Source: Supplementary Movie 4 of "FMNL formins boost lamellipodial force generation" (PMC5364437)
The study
The authors reduce or remove two formins, FMNL2 and FMNL3 (actin-assembly proteins previously reported to localise to lamellipodia), in cultured mouse cells and test what they do in lamellipodia, the thin sheet-like protrusions at the front of migrating cells.

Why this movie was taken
It is part of the RNA interference experiments on lamellipodia. It shows live B16-F1 mouse melanoma cells on laminin-coated glass, in phase contrast, with no fluorescent marker displayed. Left panel: mock RNAi (control vector with a scrambled sequence). Right panel: FMNL2+3 RNAi (two shRNA plasmids together, one against each formin). Knockdown cells were analysed about 4 days after transfection. Each panel is presented as a representative example. The clock in the left panel (minutes:seconds) runs from 00:00 to 10:14 over 121 frames, about 5 s apart. Scale bar 10 µm (right panel).

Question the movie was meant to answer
How do the lamellipodia behave over time in control cells and in cells with both formins knocked down, and do they differ?

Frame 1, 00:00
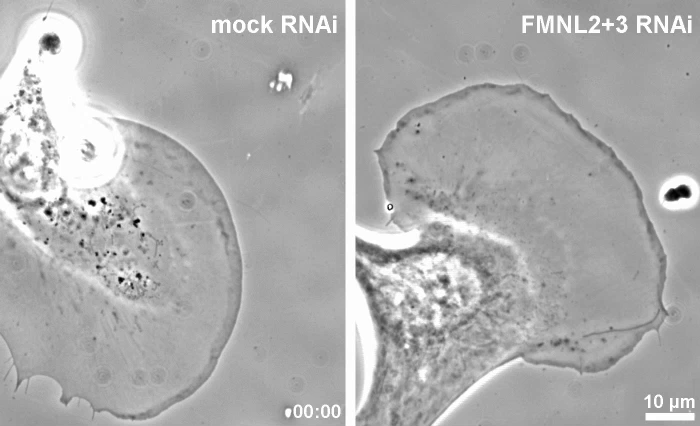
Both melanoma cells are polarised on laminin, each spreading a broad lamellipodium ahead of a thick cell body that holds the nucleus and phase-dense granules, some probably melanosomes. In such cells, laminin-bound integrins signal through Rac to the WAVE complex, which activates Arp2/3 to branch new actin filaments at the front membrane. Filament growth there pushes the membrane outward and drives the network rearward, so the edge advances only when assembly outpaces this flow and membrane resistance. FMNL2 and FMNL3 are thought to add to this machinery by nucleating or elongating filaments at the tip. The experiment asks what the sheet loses without them: its existence, its network density, its speed or its steadiness.

At this moment the control cell holds a smooth, convex front, bordered by a phase-dense band that probably marks the dense actin network, with pointed, probably retracting, edges confined to its flank. The knockdown cell also has a wide fan and a dense rim, so depleting both formins has not abolished lamellipodia here. Its rim looks narrower and more angular, with small points and a spiky corner where a side lobe meets the main front. One still frame cannot tell protrusion from stalling, and cells vary, so this difference is only a hint.

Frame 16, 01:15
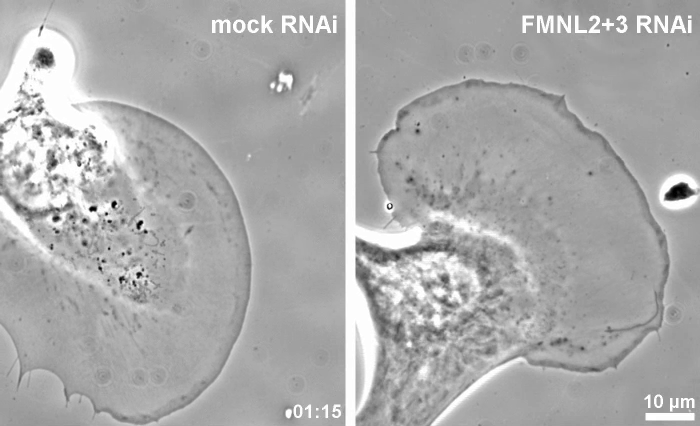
The control lamellipodium is advancing steadily: actin assembly at its tip is outpacing rearward flow along most of the front, which gains about 2 µm at its leading part and 3 µm at its top in 75 s while staying smooth and convex. Its broad rim band thins as the edge advances, so that band probably reflected sheet thickness or slight ruffling as well as actin density. Behind it, a tall rounded bulge of the cell body sinks and flattens within about a minute; this could be a bleb being drawn back by cortical contraction, or the body settling. The tail is already drawing in, by about 3 µm.

The knockdown cell protrudes unevenly: about 1.5 µm at its top, roughly 0.5 µm along the upper and leading front, almost nothing at the lower lobe. Its rim also flickers. Short stretches darken every 20–30 s as a dark band forms at the edge and fades 1–2 µm behind it, which the control rim does not do. These stretches probably stall or lift briefly and then restart. A sharp point grows on the upper front. The dark line at the lobe seam slides about 5 µm along its own length, its end turning behind the rim, which suggests a long organelle such as a mitochondrion.

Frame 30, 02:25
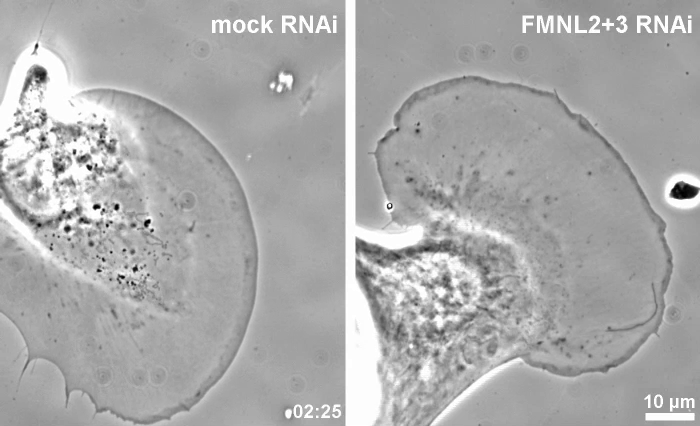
The control cell is now moving as a whole. Its front still advances smoothly, slowing slightly at its leading part (about 1.6 µm in 70 s) while the top keeps its pace (nearly 3 µm), so assembly outpaces rearward flow by most near the tail side. Its tail shortens by another 3–4 µm toward the body, leaving a thin strand behind, and the concave flank retracts, leaving fibres still stuck to laminin. This probably reflects actomyosin contraction combined with adhesion release. Faint radial streaks, probably actin microspikes, appear within the upper lamellipodium.

The knockdown cell gains about 0.6–0.7 µm at its leading part and top, and its angular lower lobe rounds into the main front. Its rim keeps darkening and fading in short stretches. The upper point narrows to a spike, tilts toward the top of the sheet and starts to slide that way along the rim, so it may be a small actin bundle or fold carried sideways. The curved line slides 1–2 µm farther behind the rim and then stops, no longer following the seam; this lengthwise travel again fits an organelle better than an actin bundle. The control still advances two to three times farther at its leading part, and its rim remains steadier.

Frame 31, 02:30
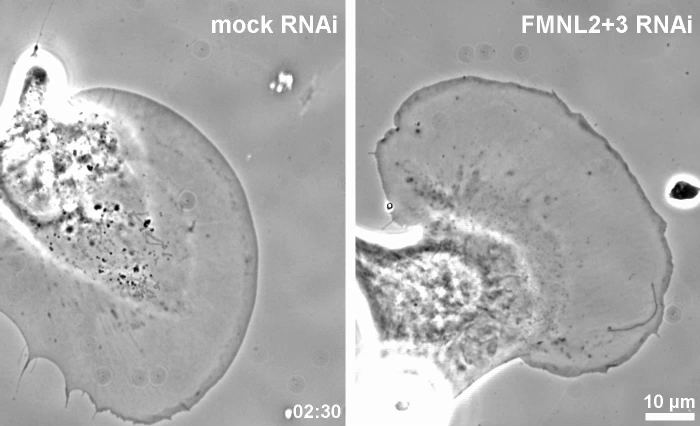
The knockdown cell itself does not change here; a large, rounded, phase-bright body about 20 µm across has come over its rear within 5 s. This is probably a detached, rounded cell or fragment in the medium. Its bright edge was already entering from outside the field beside the rear flank at 02:25, and its glare now hides the flat, textured cytoplasm behind the nucleus. A sudden recoil of the rear, with stored actomyosin tension rounding it up, or a large bleb could also look bright and round. However, the nucleus, the granules around it and the visible body margins have not shifted, which argues against tension being released.

The knockdown front keeps its irregular outline, with only the tilted upper point shortening and moving slightly along the rim, and the control front looks unchanged. The passing body therefore says nothing about how formin loss affects the lamellipodium, and 5 s is too short to compare protrusion in the two cells.

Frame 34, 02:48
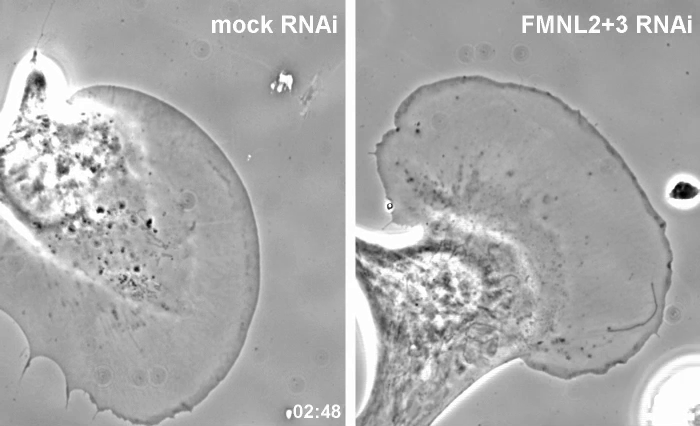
The rear of the knockdown cell is intact. The rounded, bright mass has travelled about 60 µm past the cell in 18 s and is now leaving on the far side, at about 3 µm per second and far faster than a melanoma cell crawls. It is therefore almost certainly a detached, rounded cell or fragment carried in the medium. The cytoplasm it hid is still flat and textured, and the nucleus has not moved, so the rear neither recoiled nor blebbed.

The knockdown front gains at most 0.2–0.3 µm. Its upper point leans into the rim and slides about 1 µm toward the top of the sheet, so it is being carried sideways as well as flattened. The curved line behind the front barely shifts now that its lengthwise sliding has stopped. The control front stays smooth and gains about 0.5 µm, most toward the top, which is too little to compare protrusion rates over this interval.

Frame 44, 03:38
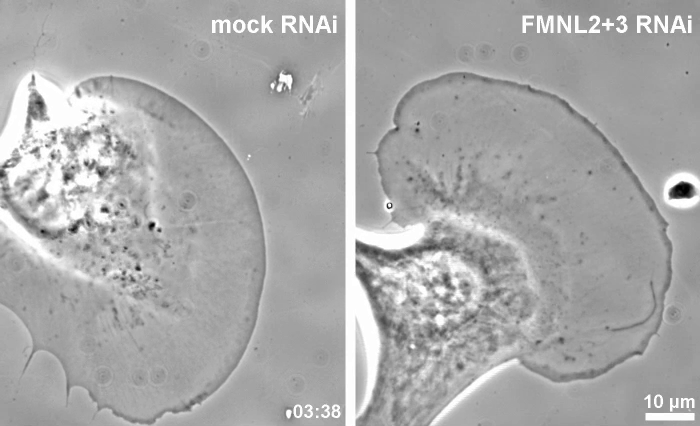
The control cell is protruding and retracting its rear together. Its tail shortens by about 5 µm toward the nucleus, probably through actomyosin contraction and adhesion release. Its front stays smooth and advances about 1.3 µm at its leading part and 2 µm on the flank nearest the tail. On that flank, short radial bands thicken and a faint arc forms behind the edge. These could be actin bundles, or sheet folds as the edge there is compressed or lifts; without an actin marker I cannot tell.

The knockdown cell now starts to protrude at its lower lobe, which had hardly moved: it gains about 0.8 µm in 50 s, as the top does, while the leading part stays almost still. The tilted point, now a low step in the edge, slides another 3–4 µm along the rim toward the top, and a second step follows it. In fibroblasts, tilted actin bundles drift sideways because rearward flow carries them (PMC7296148), so these steps may mark tilted bundles or folds. The curved line thickens and draws its inner end forward by 1–2 µm, leaving a granule behind. The rim still flickers in short stretches, so protrusion is being renewed locally rather than held steady.

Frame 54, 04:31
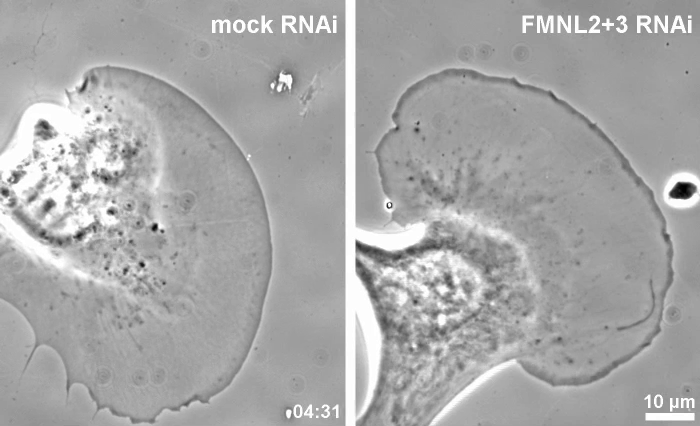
The control cell couples steady protrusion to rear retraction, so it keeps translocating. Its tail shortens by about 5 µm, gradually, and then its pointed tip rounds off. This suggests actomyosin tension pulling it in while its last adhesions to laminin give way, leaving a thin strand on the glass. Granular cytoplasm spreads forward behind the sheet, while the front gains about 1.5–2 µm along its upper and leading parts. The lower edge stops advancing and the fibres on the concave flank move little, so adhesion probably restrains that side. Near the tail, the radial bands merge or fade and a single dense fold appears at the sheet's corner, favouring local lifting or compression.

The knockdown cell gains about 0.8 µm at its lower lobe, 0.6 µm at the top and only 0.2 µm at its leading part. The two steps on its upper front keep sliding along the rim, about 3 µm each, so the points there are travelling more than being rebuilt in place. The curved line stays close to its place while the edge moves on, so the sheet between them widens. The control's greater advance persists, still one cell each.

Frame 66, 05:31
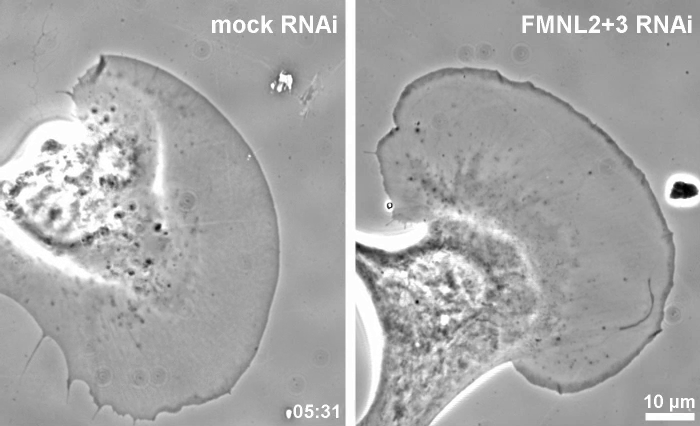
The control cell keeps moving its body forward behind an advancing sheet. Assembly outpaces rearward flow by about 1.7 µm at the leading part and 2–2.5 µm at the top, while that edge stays smooth. The rear of the thick body draws in by about 3 µm and its granules shift the same way, probably through continued actomyosin contraction. A bright line steadily sharpens where the body's front meets the sheet, suggesting a steeper thickness step as cytoplasm is pressed forward. The concave flank retracts about 2 µm, leaving a stretched fibre. At the upper corner, the dense fold lengthens to the edge and makes a sharp point, so it more likely marks a lifting or folding side margin than a passing ruffle.

The knockdown cell gains about 1.1 µm at its lower lobe but only about 0.5 µm at its top and leading part. The lobe has now kept close to 1 µm per minute since it started to move, so depletion does not prevent sustained local protrusion. The foremost step on the upper front slides about 4 µm farther toward the top. The curved line barely moves but gains a thick spot at its bend.

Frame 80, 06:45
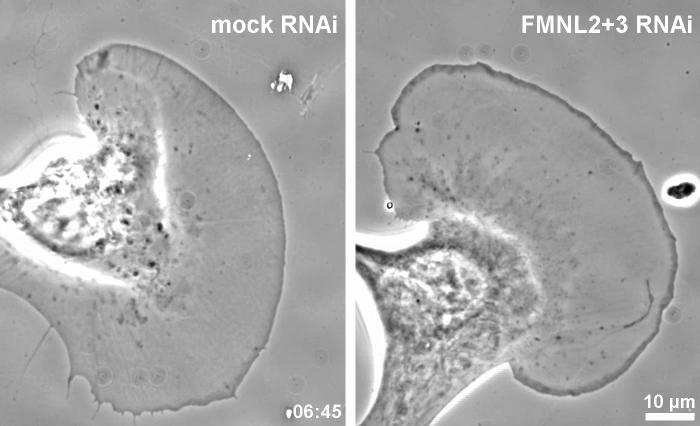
The control cell keeps assembling actin faster than it flows rearward, advancing its front by about 1.4 µm at the leading part and 2.5–3 µm at the top, but its lower margin now gives way. Stretches there withdraw by up to 2 µm and leave short retraction fibres between small scallops, so adhesion or assembly is failing on that side while the rest protrudes. At the upper corner the sheet re-spreads: the dense fold shortens to a small patch, and the sharp point becomes a rounded margin extending beyond it. The fold was therefore reversible. Fine radial streaks, probably microspikes or small wrinkles, become clearer in the nearby rim. Meanwhile the body's upper flank draws in by several micrometres and the bright step at its front lengthens, suggesting that contraction is making the body more compact.

The knockdown cell gains about 0.9 µm at its lower lobe, 0.8 µm at the top and 0.5 µm at its leading part. The lobe thus keeps its pace while its outline smooths. A new point forms where the upper front meets the leading part, and the older step slides about 5 µm farther along the rim. The curved line shifts only slightly inward as the edge leaves it behind.

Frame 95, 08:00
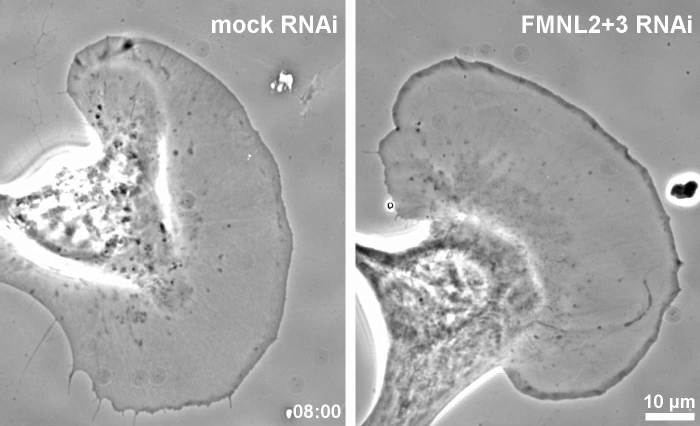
The control cell still assembles actin faster than it flows rearward, advancing about 1 µm at its leading part and 2 µm at its top, so the leading part has slowed. Its front is no longer perfectly smooth, as a few slight corners appear, so small irregularities also arise with normal formin levels. At the upper corner the rounded margin keeps spreading outward, so adhesion there has probably recovered. The dense patch persists and shifts about 6 µm along the rim toward the front, more like a travelling ruffle or sheet wrinkle. Thin streaks form behind this rim, perhaps actin bundles or elongated organelles.

The knockdown cell gains about 1 µm at its lower lobe, 0.6 µm at the top, and little along its leading part, where a new small point develops. The points on the upper front are carried along the rim: the older step moves about 5 µm and has now reached the top, and the newer one follows about 3 µm. A thin line extends from the body into the sheet and nearly joins the inner end of the curved line, perhaps a microtubule-guided organelle or a fibre.

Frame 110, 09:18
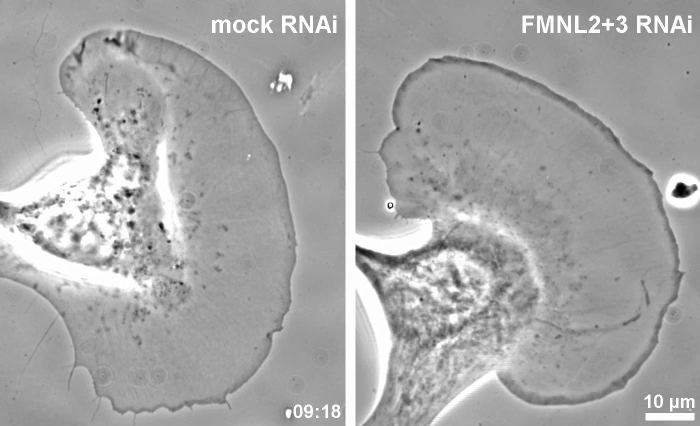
The control cell keeps its lamellipodium assembling faster than it flows rearward, but only modestly: about 1 µm at its leading part, slightly more at the top, and 1.5 µm outward at the upper corner. A small step forms where the front meets its lower edge, so neighbouring stretches can fall out of register with normal formin levels too. At the upper corner, the dense patch throws a thin dark thread back behind the rim, then breaks up as the thread fades, while the second fold there lengthens to the edge. This fits a sheet wrinkle or ruffle. One thin streak behind that rim breaks into granules, favouring organelles, perhaps mitochondria, over actin bundles.

The knockdown cell gains about 1 µm along its lower lobe, about as much as the control's leading part, but only 0.6 µm at the top and 0.2 µm at its own leading part. The steps on the upper front keep sliding along the rim. The curved line splits at its bend into two short, thick rods that stay nearly in place. Breaking this way after sliding lengthwise and thickening resembles mitochondrial fission, although a fold or bundle could also come apart.

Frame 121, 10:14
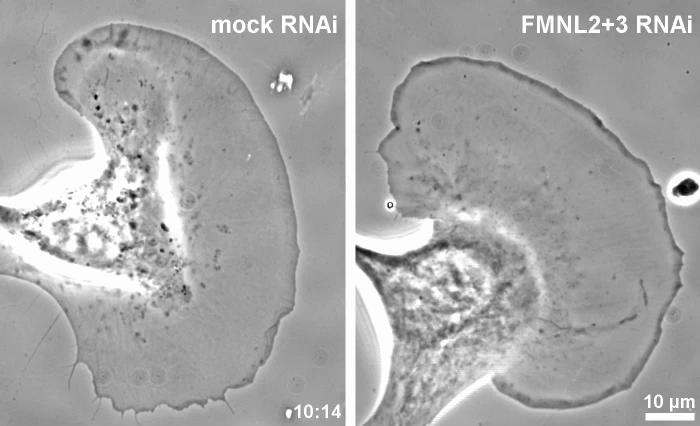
The control cell still assembles actin faster than it flows rearward at its front, gaining about 1.5 µm at the top but only about 0.7 µm at its leading part. The folds at the upper corner soften into faint patches while the margin spreads, so they were probably reversible wrinkles in a poorly adherent sheet. The lower front becomes more scalloped, with new corners and small retraction points, so an uneven edge is not specific to formin loss.

The knockdown cell gains about 0.7 µm at its lower lobe, as much as the control's leading part, but little at its top or leading part. Its steps still slide along the rim, which also still darkens and fades in short stretches. The two rods left from the curved line stay put, separated by a gap.

Over the ten minutes, depletion left a wide, persistent lamellipodium here, but one that advanced less over most of its front and did so through a flickering rim. That fits FMNL2/3 supporting steady, effective protrusion more than lamellipodium existence, although one cell each cannot establish it, nor separate slower assembly from faster rearward flow.

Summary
Each melanoma cell pushes a lamellipodium over laminin by assembling actin at the front membrane. The edge advances only where assembly outpaces rearward flow, while probable actomyosin contraction and adhesion release bring up the rear. The control cell did both. By 10:14 its leading part had advanced about 12 µm and its top about 20 µm, while its lower edge gained nothing. The leading part moved at about 1.4–1.7 µm per minute until 05:31 and about 0.8 after 06:45. Its tail shortened from the start, rounded off by 04:31, and its body became more compact behind a steep thickness step. An upper-corner fold appeared and softened as that margin re-spread. The lower margin withdrew and became scalloped from about 05:31.

The knockdown cell kept a wide lamellipodium throughout but gained only about 3 µm along its leading part and upper front, 6 µm at the top and 7–8 µm at the lower lobe, which started moving only after about 02:48. Its rim flickered in short stretches every 20–30 s, and points slid sideways along it. Its nucleus moved forward by 2–3 µm, about as far as its leading edge. The bright mass at its rear at 02:30 was probably a drifting cell or fragment.

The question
The movie answers it partly. Both cells keep a lamellipodium for ten minutes, so reducing both formins did not abolish it in this cell. They differ in behaviour: the control advances three to four times farther at its leading part and top, and its front rim stays comparatively even, while the knockdown rim repeatedly darkens and fades and its edge carries travelling steps. The 00:00, 04:31 and 10:14 frames show the advance best; the flicker needs consecutive frames. Two things limit the contrast: the knockdown lobe sustained 0.7–1 µm per minute, equal to the control's leading part after 06:45, and the control's lower edge also became irregular. One cell each, unknown residual formin and no actin marker mean the movie cannot establish causation, or separate slower assembly, faster rearward flow and different adhesion.

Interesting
1. The knockdown rim runs through cycles: dark bands form at the edge and fade 1–2 µm behind it, every 20–30 s and in patches only about 1 µm wide along the rim, while the control shows no such rhythm. The rim may repeatedly stall, thicken or lift because its actin network pushes less effectively. The rhythm is clear here, its cause uncertain, since phase density mixes thickness and composition. The study's labelled-actin examples show a narrower actin band in knockdown cells, which fits a thinner zone of pushing network. Imaging actin with a membrane or volume marker in many cells, at matched protrusion speeds, would test it.

2. Points on the knockdown front do not simply come and go. One forms on the upper front by 01:15 and slides about 30 µm along the rim to the far side of the top, at roughly 4 µm per minute; others follow. In fibroblasts, rearward flow carries tilted actin bundles sideways (PMC7296148), so these may be tilted bundles or folds. Confidence is moderate for the travel, low for the mechanism. Labelled actin with flow tracking would decide.

3. The knockdown cell's curved line first slides lengthwise about 5 µm out of the lobe seam, then thickens, lags behind the edge and splits into two rods between 08:00 and 09:18. This resembles a mitochondrion more than an actin bundle or fold. Confidence is moderate. Live mitochondrial and microtubule markers would distinguish these.

